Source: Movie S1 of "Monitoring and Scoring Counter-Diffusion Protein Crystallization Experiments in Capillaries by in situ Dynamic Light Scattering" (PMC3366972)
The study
The authors test whether dynamic light scattering can follow counter-diffusion crystallization trials inside thin capillaries, and compare it with optical microscopy and a 1D simulation. The protein is purified glucose isomerase from Streptomyces rubiginosus; there are no cells.

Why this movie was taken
It is an optical record of a counter-diffusion experiment. In the paper's set-up, capillaries of 0.1, 0.2 and 0.3 mm inner diameter hold protein (50 mg/ml stock, Hepes pH 7.0); an extra 0.3 mm one also contains 0.075% agarose. One end is wax-sealed; the open end is pushed through an agarose layer into 3.0 M ammonium sulphate. Precipitant enters from the right. The frames show four horizontal capillaries of different widths, unlabelled, so which is which is unsure. Transmitted-light greyscale, no dye. Playback is accelerated; frame interval, total time and scale are not given. The field of view may not stay fixed along the capillaries.

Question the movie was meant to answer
What, if anything, changes inside the capillaries over time after contact with the precipitant, where, and does it differ between capillaries?

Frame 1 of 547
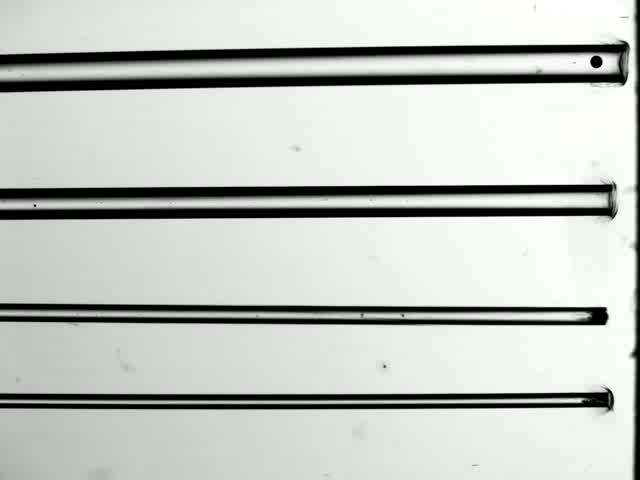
Glucose isomerase, a soluble tetrameric enzyme of about 170 kDa, sits in buffer inside these four capillaries, and ammonium sulphate can reach it only through the open mouths on the right, by way of the agarose. At high concentration the salt competes for the water that solvates the protein and favours protein-protein contacts. Small salt ions diffuse at least ten times faster than the tetramer, so salt should run inward while most protein stays put, and narrow bores or a gel suppress convection. In other counter-diffusion work, the steep rise in supersaturation near the mouth gives amorphous precipitate or many small crystals, and gentler conditions deeper in give fewer, larger ones. The movie tests whether that sequence appears, and whether bore or agarose alters it.

For now most of the protein appears still dissolved: the lumens are largely clear, though aggregates too small to see cannot be excluded. The two narrower capillaries already hold dark, ragged material at their mouths, probably protein precipitated on first contact with salt, although agarose or trapped air could look similar. The two wider ones lack such a plug; the smooth dark sphere in the widest is probably an air bubble. The scattered specks cannot be identified as crystals.

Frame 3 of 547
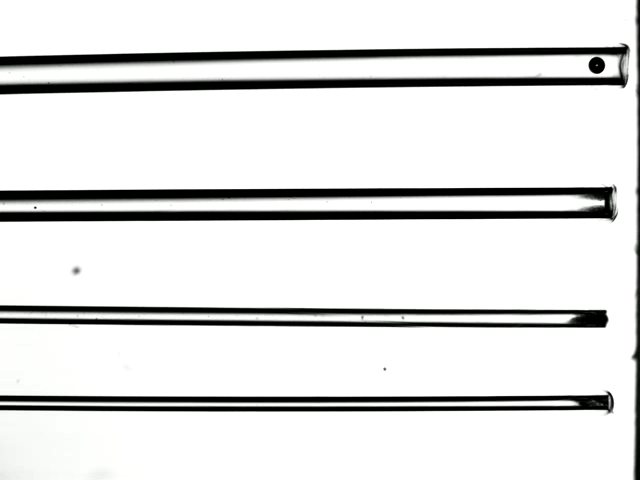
Glucose isomerase is now coming out of solution just inside three of the four mouths, as salt crosses the agarose and drives protein-protein contacts faster than ordered packing can probably keep up. The second-widest capillary, clear at first, gains dark material at its mouth that then spreads inward along both walls, leaving a paler core. The plugs in the two narrower capillaries also lengthen inward, which makes static agarose or trapped air a less likely explanation for them. Brighter illumination after the first frame would hide faint turbidity, not create this darkening. The material looks like amorphous precipitate or unresolved microcrystals. The wall-hugging pattern may be a coating of precipitate, or partly light bent by the steep salt gradient.

The widest capillary shows no precipitate, but its bubble enlarges. Arriving salt may be driving dissolved gas out of solution, although warming could do the same. Its delay could reflect poorer contact at the mouth, so bore or agarose cannot yet be credited.

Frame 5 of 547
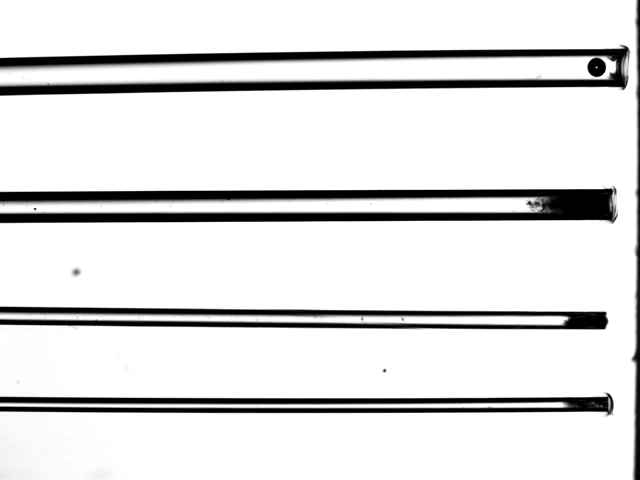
Glucose isomerase is now precipitating across the whole bore of the second-widest capillary, as inflowing salt carries more of the solution past its solubility limit. Separate specks and a grainy haze form deeper in while a pale core persists near the mouth; the core then closes, leaving an opaque plug with a clumpy inner edge. That makes real precipitate the likelier source of the earlier wall shading, with at most a minor part from bent light. The leading grains suggest many nucleation events or clustering aggregates, but no crystal facets are resolved.

The plugs in the two narrower capillaries lengthen far less. One-dimensional diffusion should not depend on bore, so dense salt solution flowing into the wider tube may be helping, or the narrow plugs and mouths may restrict entry. The widest capillary now gains its first dark deposits, against the walls at its mouth, so salt entry there was probably delayed rather than blocked. Its late start argues against bore alone setting the order.

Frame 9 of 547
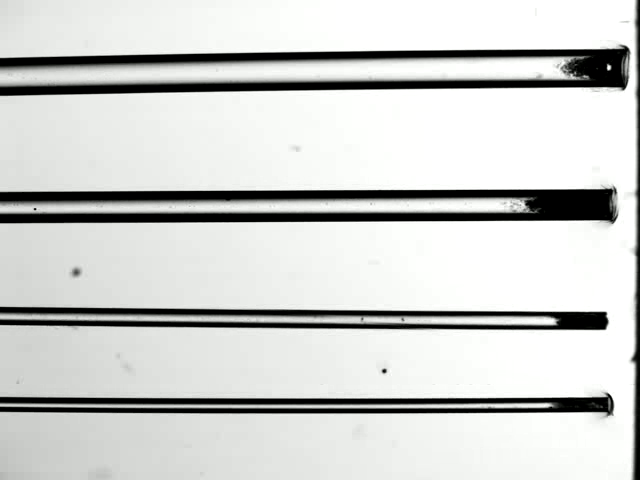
Glucose isomerase in the widest capillary is now precipitating quickly, repeating the sequence seen next door. Deposits thicken from the walls, enclose the bubble and continue past it as a granular tongue, while the pale core behind the bubble shrinks almost to a spot. Salt therefore gets around the bubble, which at most delayed it. Despite its late start, this front now lies deeper than those in both narrower capillaries, so bore probably matters once entry begins, perhaps through density-driven flow or a less restricted mouth.

In the second-widest capillary, the opaque plug lengthens more slowly than before, with separate grains ahead of it. Slowing is expected as diffusion flattens the salt gradient, and the plug may also hinder entry. Grains ahead of dense material suggest nucleation at lower supersaturation, but no facets identify crystals, and dimmer lighting late in the interval makes faint grains easier to see. The narrower plugs advance only slightly.

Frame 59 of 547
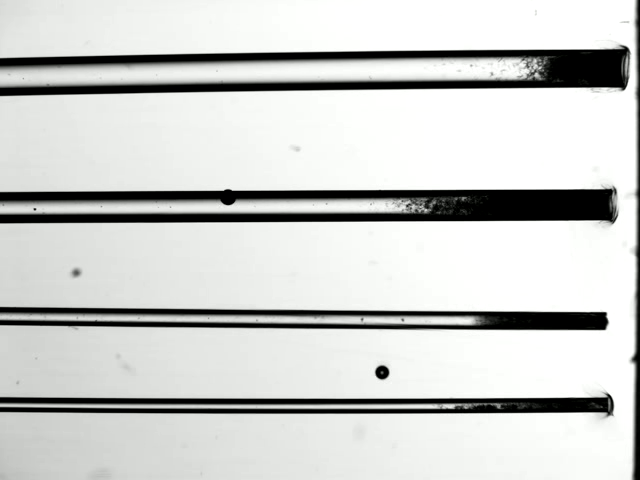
Glucose isomerase now comes out of solution as separate grains well ahead of the solid plugs in both wider capillaries. In the second-widest, grains spread inward fast and then slow, and the plug follows more slowly, so the transition zone widens. That fits a salt gradient that flattens as it diffuses: at lower supersaturation fewer nuclei form and each grows larger. The angular grains in the widest could be small crystals, but facets remain unresolved.

The third capillary instead advances a smooth, shaded front, probably protein particles too small to resolve. The agarose tube is a 0.3 mm one, so gel is an unlikely cause in so narrow a bore. The narrowest fills patchily.

Both narrow capillaries now carry dense precipitate deeper than the widest's plug, so my bore argument was premature, although the widest's sparsest grains still lie deepest of these three. Bubbles also grow beside the third capillary and at the second-widest's outer wall, favouring warming or general degassing over arriving salt.

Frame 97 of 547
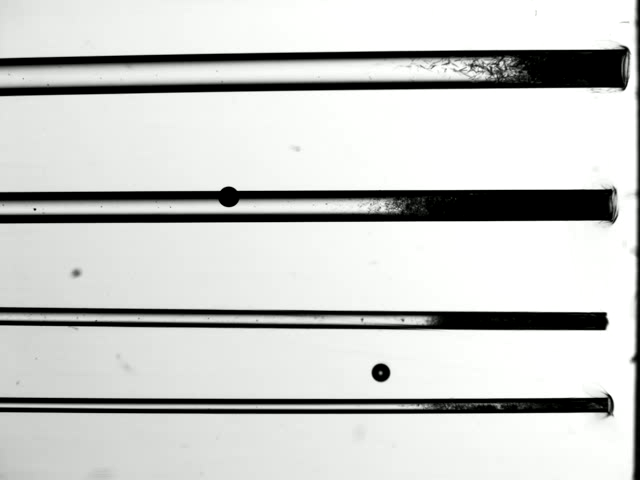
Glucose isomerase is building two kinds of solid as salt moves deeper. In the widest capillary, the sparse grains called angular earlier turn out to be elongated. They darken and lengthen into a loose mesh across the bore, new streaks appear further inward, and the opaque plug creeps after them. Few nuclei at modest supersaturation, each fed by surrounding dissolved protein, would explain this. They could be rod-like crystals, the edges of larger transparent ones, or strands of aggregate; slight curvature in some favours strands, and no facets settle it.

The second-widest makes finer, denser grains, which its plug absorbs from behind. Agarose in one of these tubes might cause the difference, but that is a guess.

The third capillary keeps its smooth front, so nucleation there is probably still dense and fine, and it advances most: roughly one and a half times as far as the widest's leading streaks or the second-widest's grains. The narrowest's patchy fill falls between. The bubbles keep growing, even outside the lumens, supporting general degassing or warming.

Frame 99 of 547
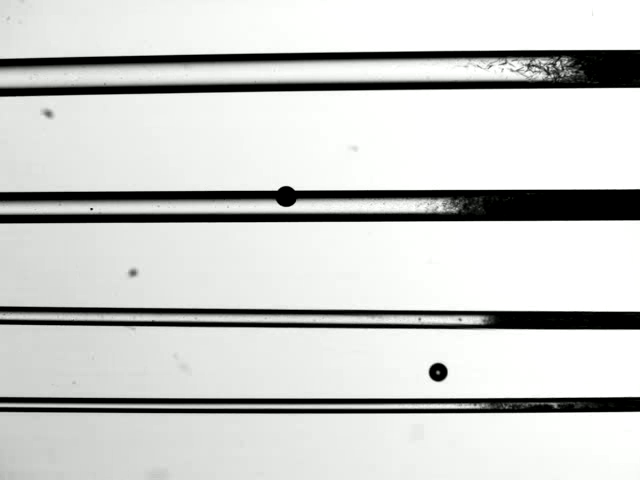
Glucose isomerase does not visibly advance or redissolve over this interval. The viewed region has moved deeper along the capillaries, so the apparent retreat of all four fronts toward the mouths is not dissolution: bubbles, specks and precipitate all shift together by the same amount. The elongated mesh in the widest capillary, the fine grains in the second-widest, the smooth front in the third and the patchy fill in the narrowest all keep their form and their spacing from these landmarks.

The newly exposed deeper stretch holds largely clear solution in every capillary, with only scattered specks that cannot be identified as crystals. Most protein there is probably still dissolved. Salt may already have diffused past the visible fronts without raising supersaturation enough for nucleation, or nuclei may still be too small to see. The mouths are now out of view, so further advance has to be judged against fixed marks, and changes at the salt entrance can no longer be followed.

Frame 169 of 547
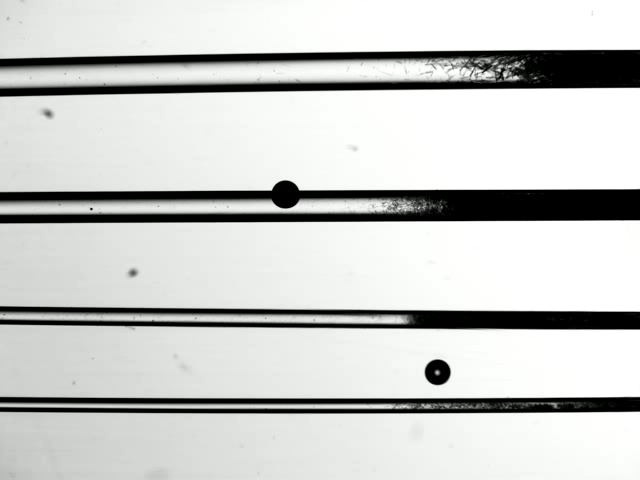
Glucose isomerase keeps leaving solution deeper in every capillary as salt diffuses inward. With the field now fixed, this is real advance. In the third capillary, the smooth front passes over specks that hold their place instead of pushing them ahead, so the solid probably forms locally from dissolved protein.

In the widest, isolated, mostly straight rods appear faintly well ahead of the mesh, and the stretch behind them fills and darkens until the plug overtakes it. Such straight, separate rods now favour crystals over the strands I had considered, although facets remain unresolved. Sparse nucleation at modest supersaturation, followed by growth and further nucleation as salt rises, would explain the sequence. The second-widest still makes finer, denser grains.

How far solid gets depends on which solid is followed. The widest's scattered rods push furthest in, while both wider plugs advance least. The third capillary's compact front moves at a nearly steady pace and the narrowest's patchy fill keeps up with it. Differences in salt entry or local nucleation threshold could cause this; bore alone is unproven. The bubbles keep growing, including the one outside the lumens.

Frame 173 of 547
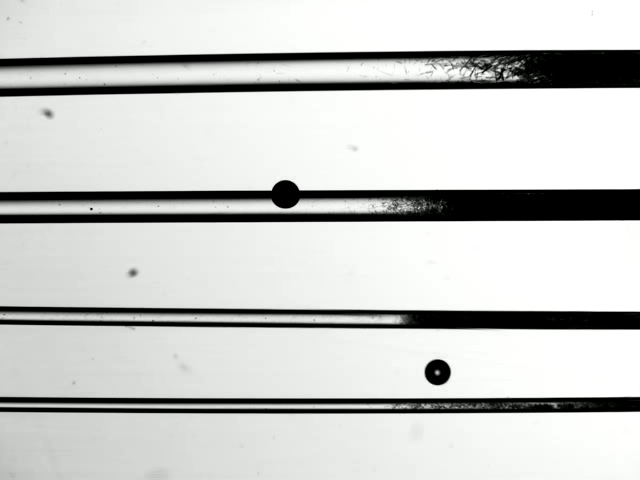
Glucose isomerase leaves solution only slightly further in over this short interval. The clearest sign is in the third capillary, where the smooth front creeps inward a little past fixed specks, continuing the steady advance noted before. Its edge stays compact, so nucleation there is probably still dense and confined to a narrow zone where incoming salt just takes the protein past its nucleation threshold.

In the other three capillaries, the rods, fine grains and patchy fill neither advance measurably nor redissolve. Slow growth below what can be resolved here remains possible, so this does not show that salt has stopped arriving or that protein has run out. Some leading particles in the second-widest and narrowest look short and elongated, so "grains" and "patchy" may understate their shape; they could be small needle-like crystals or aggregates. The bubbles do not enlarge noticeably either.

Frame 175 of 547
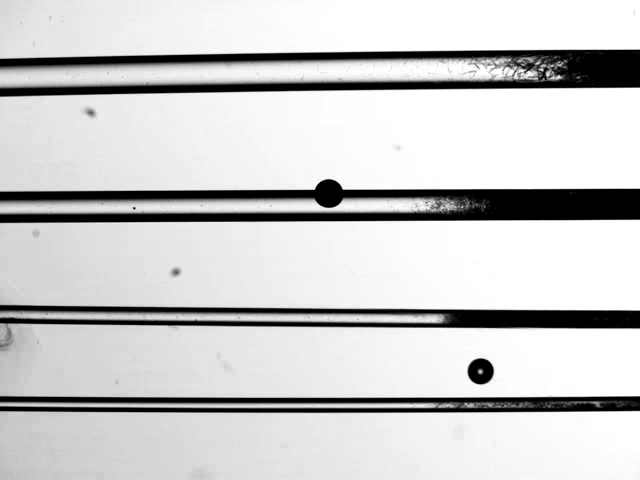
Glucose isomerase neither advances nor redissolves measurably over this interval. The viewed region has again stepped deeper along the capillaries, so the apparent retreat of all four fronts toward the mouths is not dissolution: the bubbles, fixed specks and solid protein shift together by the same amount. Measured against those landmarks, even the third capillary's smooth front, the one that was still creeping, holds its place within what can be resolved. Since it had been advancing steadily, the interval is probably just too short to show its slow progress, rather than salt supply having stopped.

The rods in the widest capillary and the finer particles in the second-widest and narrowest keep their arrangement. The short stretch newly brought into view holds mostly clear solution in every lumen, with a few unidentifiable specks. Protein there is probably still dissolved, with any salt that has reached it too dilute, or too recent, to have produced visible nuclei.

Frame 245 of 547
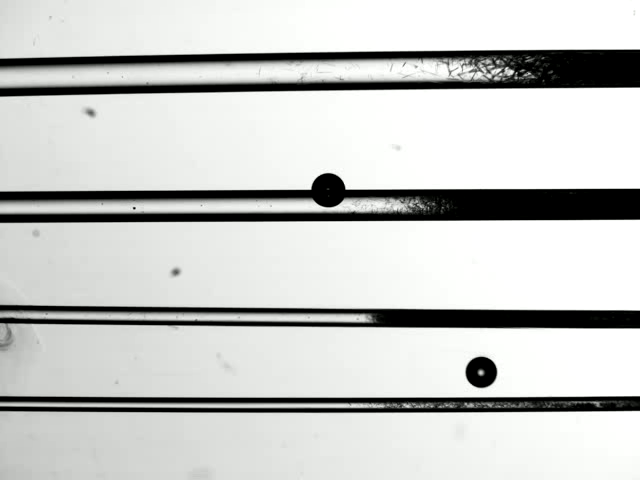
Glucose isomerase keeps leaving solution deeper in all four capillaries, and it is nucleating well ahead of where the solid becomes opaque. The leading particles advance by broadly similar distances everywhere, as shared diffusion-limited salt entry would predict, although the third capillary's compact front and the narrowest's leading particles gain somewhat more than the rest. The opaque plugs in the two wider tubes lag, especially in the widest.

In the widest, new straight rods appear in formerly clear solution while the mesh behind them thickens, so sparse nuclei probably feed on nearby dissolved protein long before they block the light. The second-widest's newest particles look coarser and more elongated than its earlier grains, consistent with fewer nuclei at gentler supersaturation, though facets remain unresolved. Dark spots on its lower wall are probably early wall-attached solid. The third keeps its compact front at a nearly steady pace, suggesting that dense nucleation persists there.

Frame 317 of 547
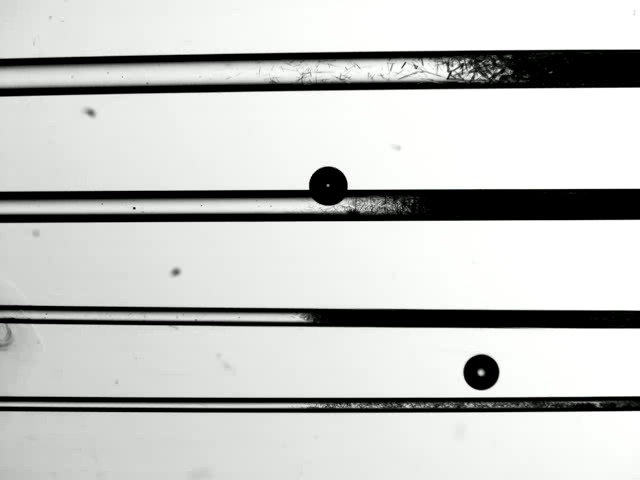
Glucose isomerase now mostly adds solid where crystals or aggregates already exist in the widest capillary: rods darken and thicken in place, the opaque plug keeps closing on them, and only a few faint, isolated rods appear beyond the leading group. That sparse advance covers less than half the distance the third capillary's front gains. Growing rods may draw down nearby dissolved protein and hold back new nucleation ahead, but they do not stop it. The similar leading advances I reported earlier therefore no longer hold.

The second-widest sends particles past the bubble, and a small dark spot on its lower wall enlarges into a tuft and stays put, so some solid grows attached to the glass, perhaps from a nucleus that formed there.

The third capillary's compact front and the narrowest's patchy fill gain most, by similar amounts. The third's pace is nearly steady until it begins to slow at the end, and its edge now looks spiky. Some of that dense solid may thus be needle-like crystals rather than amorphous precipitate, although facets remain unresolved. Light still passes between the narrowest's particles.

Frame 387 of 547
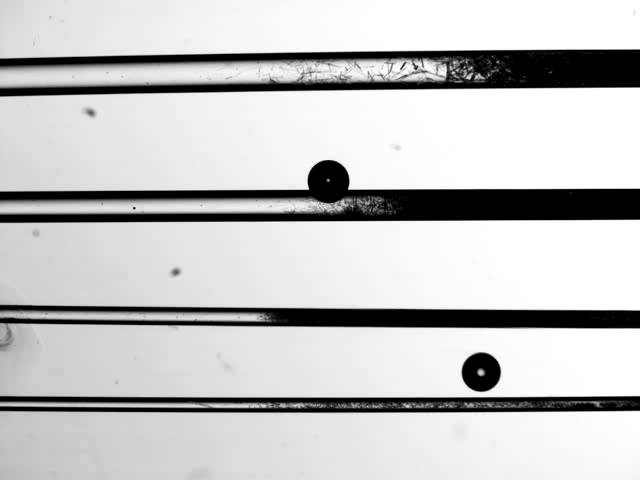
Glucose isomerase advances more slowly in the third capillary: its front, now slightly ragged, covers only about three fifths of the distance gained over the previous, equally long stretch. The growing bubbles do not slow so abruptly, so a change in frame spacing is an unlikely cause. A flatter salt gradient or less dissolved protein ahead of the front could be.

In the widest, rods behind the clear zone join into a straight edge spanning the bore, and solid darkens up to that edge but not past it. The few faint rods already lying beyond the leading group lengthen, and a few more marks appear ahead, so sparse nucleation continues without a break.

The narrowest's leading particles outrun the third's front. Well ahead of them, a faint straight streak lengthens at both ends and darkens until it crosses the bore obliquely. Growth along one straight axis favours an elongated crystal over a drifting strand.

The second-widest's plug and leading particles advance modestly, the wall tuft persists, and a second, smaller tuft grows on the lower wall further in. No facets are resolved, so local nucleation can only be suggested as the cause of these textures.

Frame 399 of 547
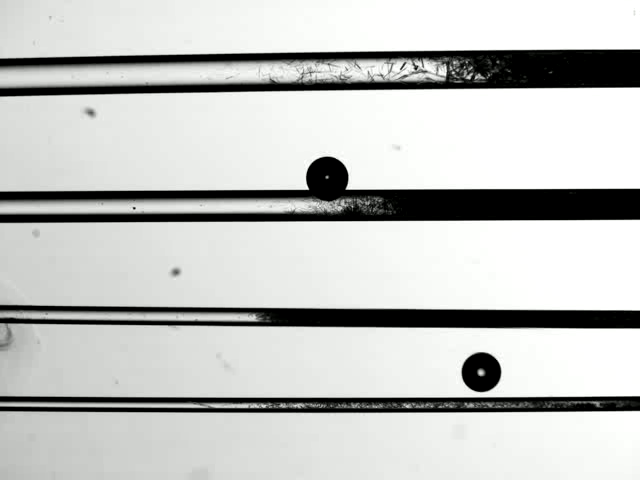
Glucose isomerase keeps leaving solution slowly, with small gains and no change in how each capillary fills. In the second-widest, the opaque plug closes a little further on the wall tuft while the foremost particles barely move, so new solid mostly thickens the zone already seeded. The third capillary's compact, ragged front again creeps inward past fixed specks, in keeping with its recent, reduced pace. Leading rods in the widest hold their places, and the isolated streak in the narrowest lengthens slightly and darkens, continuing its earlier growth as a crystal would, although the gain in length is near the limit of what can be resolved.

The bubble beside the second-widest shifts outward, mostly late in the interval, while the tube and specks stay still. It uncovers part of the lumen, so solid newly visible there need not be newly formed. The bubble is therefore not a reliable fixed mark for judging later advance.

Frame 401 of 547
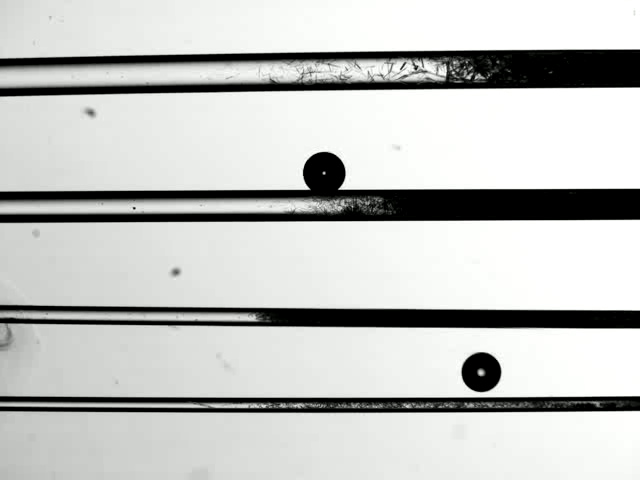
Glucose isomerase neither advances nor redissolves measurably over this short interval. The rods in the widest capillary, both wall tufts and the opaque plug in the second-widest, the ragged front in the third and the isolated streak in the narrowest all keep their places relative to the fixed specks. Given the slow progress before, growth is probably just too small to resolve here, rather than salt or protein having run out.

The only clear change is that the bubble beside the second-widest jumps outward in a single step, at about constant size, and then rests clear of the lumen. An abrupt jump suggests that it lost its hold on the tube's outer wall. The solid inside is not dragged along, which confirms that the bubble lies outside the bore and did not impede salt or protein within it. The stretch it uncovers holds fine, thread-like or needle-like particles up to the upper wall, continuous with their neighbours, so they probably formed while hidden. Whether they are crystals remains unresolved.

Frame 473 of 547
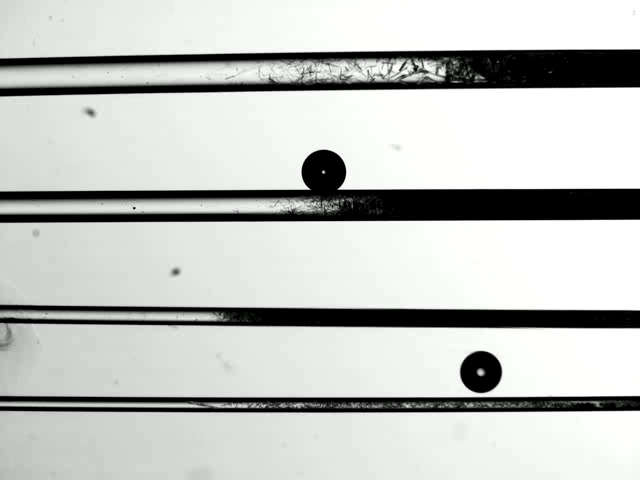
Glucose isomerase is still leaving solution, and the third capillary now does so over a broader zone. Its leading particles gain the most ground, moving clearly past its opaque edge, so the once compact front spreads into separate spiky grains. This weakens my picture of nucleation confined to a narrow zone. As the salt gradient flattens, supersaturation there probably rises more gently, so fewer nuclei form and more light passes between them.

The widest capillary mainly thickens: solid fills in behind a fixed cross-bore edge and the plug closes on it, while faint rods become clearer ahead. In the second-widest, a straight thin line starts at the upper wall early in the interval, lengthens across the lumen and then persists. The smaller tuft on the lower wall strengthens, and a third, fainter one emerges still further in. Needle growth from the glass would explain all three, but no facets confirm crystals.

The narrowest's patchy fill extends until it reaches the isolated streak around mid-interval, then stops. The streak stays in place and keeps darkening, so it may be taking up the protein that new nuclei would need.

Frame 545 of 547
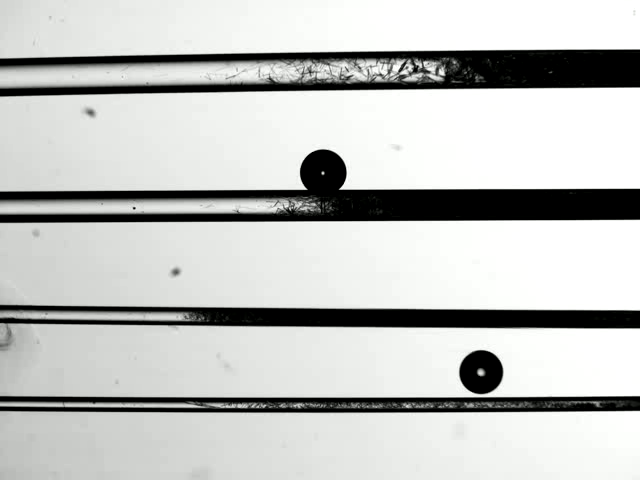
Glucose isomerase now mostly adds to solid already seeded, except in the third capillary, where the spiky front still creeps inward and the darker zone follows, at less than half the pace it kept before its edge turned spiky. New nuclei there probably still form as salt arrives, but more gradually.

In the second-widest, the lower-wall tuft ahead of the cross-bore line gradually darkens into a spray of radiating needles. A fainter tuft further in also becomes clearer, while the zone behind darkens. Both tufts hold their place, supporting growth from glass-attached nuclei fed by surrounding dissolved protein. Such sprays make needle crystals more likely, but radiating aggregates remain possible.

The widest gains a few faint rods ahead, as existing rods darken and solid thickens behind the fixed edge. The narrowest's patchy fill stays halted at the outer end of its streak, which thickens and darkens, with clear lumen still beside the streak's deeper part. Clear solution remains deeper in every lumen, so the capillaries have probably not reached equilibrium. Their textures differ consistently, but unidentified tubes prevent crediting bore or agarose.

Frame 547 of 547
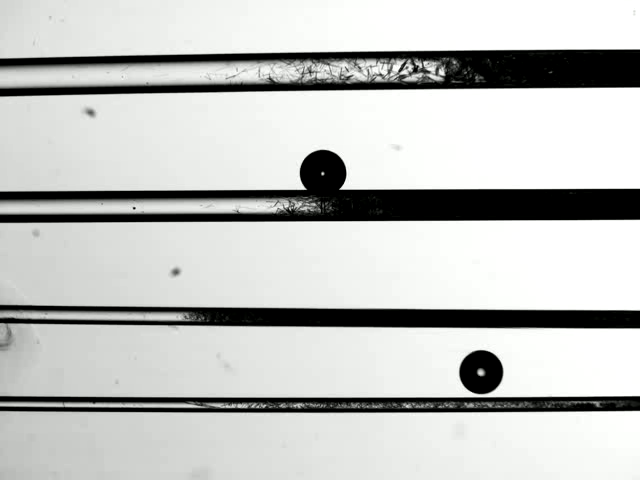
Glucose isomerase neither advances nor redissolves measurably over this last, very short interval. The rods in the widest capillary, both wall tufts and the cross-bore line in the second-widest, the third's spiky front and the narrowest's streak all hold their places and darkness relative to the fixed specks. Even the third front's steady creep is too slow to register here, so this stillness does not show that salt or protein has run out.

The movie therefore ends with the process probably unfinished: each lumen grades from dense solid on the mouth side, through separate rods, needles or grains, to largely clear solution deeper in. That order fits salt diffusing inward and supersaturation falling with depth. The capillaries differ in texture and in how far solid reaches, but the needles' crystallinity and the roles of bore and agarose remain unproven.

